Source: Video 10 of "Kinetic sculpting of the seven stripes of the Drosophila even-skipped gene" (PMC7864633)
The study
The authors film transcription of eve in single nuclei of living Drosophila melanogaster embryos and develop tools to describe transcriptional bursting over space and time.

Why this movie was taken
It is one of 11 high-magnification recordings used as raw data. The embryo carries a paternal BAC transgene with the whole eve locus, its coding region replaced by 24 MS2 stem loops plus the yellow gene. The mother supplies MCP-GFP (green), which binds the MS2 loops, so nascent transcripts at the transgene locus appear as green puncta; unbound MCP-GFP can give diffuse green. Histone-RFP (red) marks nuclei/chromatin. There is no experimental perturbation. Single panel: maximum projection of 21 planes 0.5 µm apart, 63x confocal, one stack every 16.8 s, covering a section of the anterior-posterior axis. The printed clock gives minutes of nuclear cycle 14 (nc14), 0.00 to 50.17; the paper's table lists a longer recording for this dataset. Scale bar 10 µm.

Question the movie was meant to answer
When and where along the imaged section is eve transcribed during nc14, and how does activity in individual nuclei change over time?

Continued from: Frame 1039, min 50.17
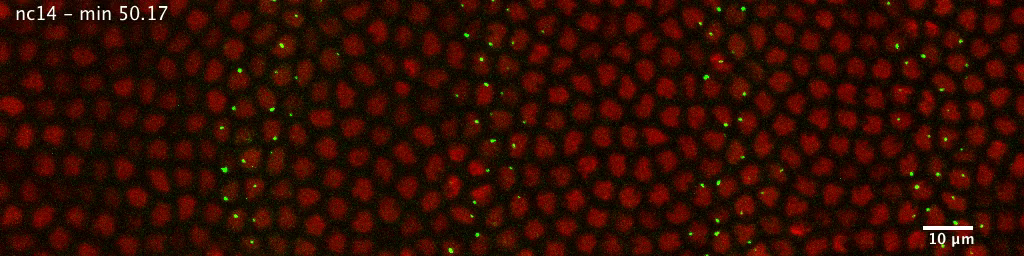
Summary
In this shared-cytoplasm embryo, MCP-GFP puncta report polymerases transcribing the eve transgene, while enhancer inputs, known from other work, decide which nuclei fire. At 0 min a slanted mitotic wave crossed the section from the posterior, scale-bar end. Nuclei re-formed by about 4 min, and the first persistent locus appeared from 4.06 min. Recruitment was staggered but fast: about two dozen puncta at 5.80 min, forty-five at 6.38, 120 at 8.12 and 170 by 11.89. Neighbouring loci strengthened and faded independently, as expected from intermittent initiation followed by polymerase run-off.

Activity peaked at about 180 nuclei near 14–17 min, then declined to about 95 at 50.17. Coarse bands appeared by 18.56 min and four ragged stripes, eve stripes 1 to 4, by 23.49, mainly as nuclei between them fell silent, probably through gap repression. Followed nucleus by nucleus, the stripes then moved anteriorly, gaining loci in front and losing more behind. Between 18.56 and 50.17 min stripes 2, 3 and 4 shifted about 10–15 µm, two to three nuclei, and stripe 1 by about 5 µm. Nuclei themselves drifted posteriorly, most at the head end, partly hiding this shift. Fixed-embryo work found the same opposition between expression flow and nuclear flow in the anterior (PMC1794437).

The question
The movie answers most of this. When and where are clear: no convincing transcription during mitosis (0.00), sparse onset (5.80), broad, uneven firing (11.89), four stripes (23.49), their anterior shift (29.00 onward) and late thinning of stripes 1 and 4 (50.17). Loci between stripes often fired early and then stopped.

Individual nuclei are answered less completely. Loci switched on and off, including one that paused from about 10.4 to 12.5 min and fired again, one that fired only from about 15.9 to 19.1, and a stripe 4 locus lost by 26.97, while about twenty stripe 4 nuclei stayed active almost throughout 23.5–29 min. Burst rates still need model-based analysis, because elongating polymerases smooth over pauses and weak puncta escape detection. Stripe identity comes from the study's stripe-coloured rendering, not from this movie alone.

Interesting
1. The far end, in front of stripe 1, stayed almost silent even during broad early firing, unlike the future interstripes. It is probably head tissue outside eve's expression domain, kept off by different inputs. Fairly confident. Co-image head gap proteins; delete candidate repressor sites and look for early firing.

2. Transcription onset did not simply follow mitotic order: the posterior end divided first but had few active nuclei at 6.38 min and filled in by about 10.7. Across the section, the edge that divided first did fire first, yet its lead grew from about half a minute or more to one to three minutes near stripe 1. Local enhancer input may outweigh nuclear age. Moderately confident, since surface curvature affects detection. Align each nucleus to its own anaphase and compare with a uniformly driven MS2 reporter.

3. Stripes shift by switching loci off behind and on in front, so a nucleus can pass from stripe to interstripe within minutes. Moving gap repressor boundaries may time each nucleus's active window. Moderately confident of the shift; the cause is not reported here. Image eve-MS2 with tagged Krüppel, Knirps and Giant in the same nuclei, and ask whether repressor rise precedes each posterior shut-off.

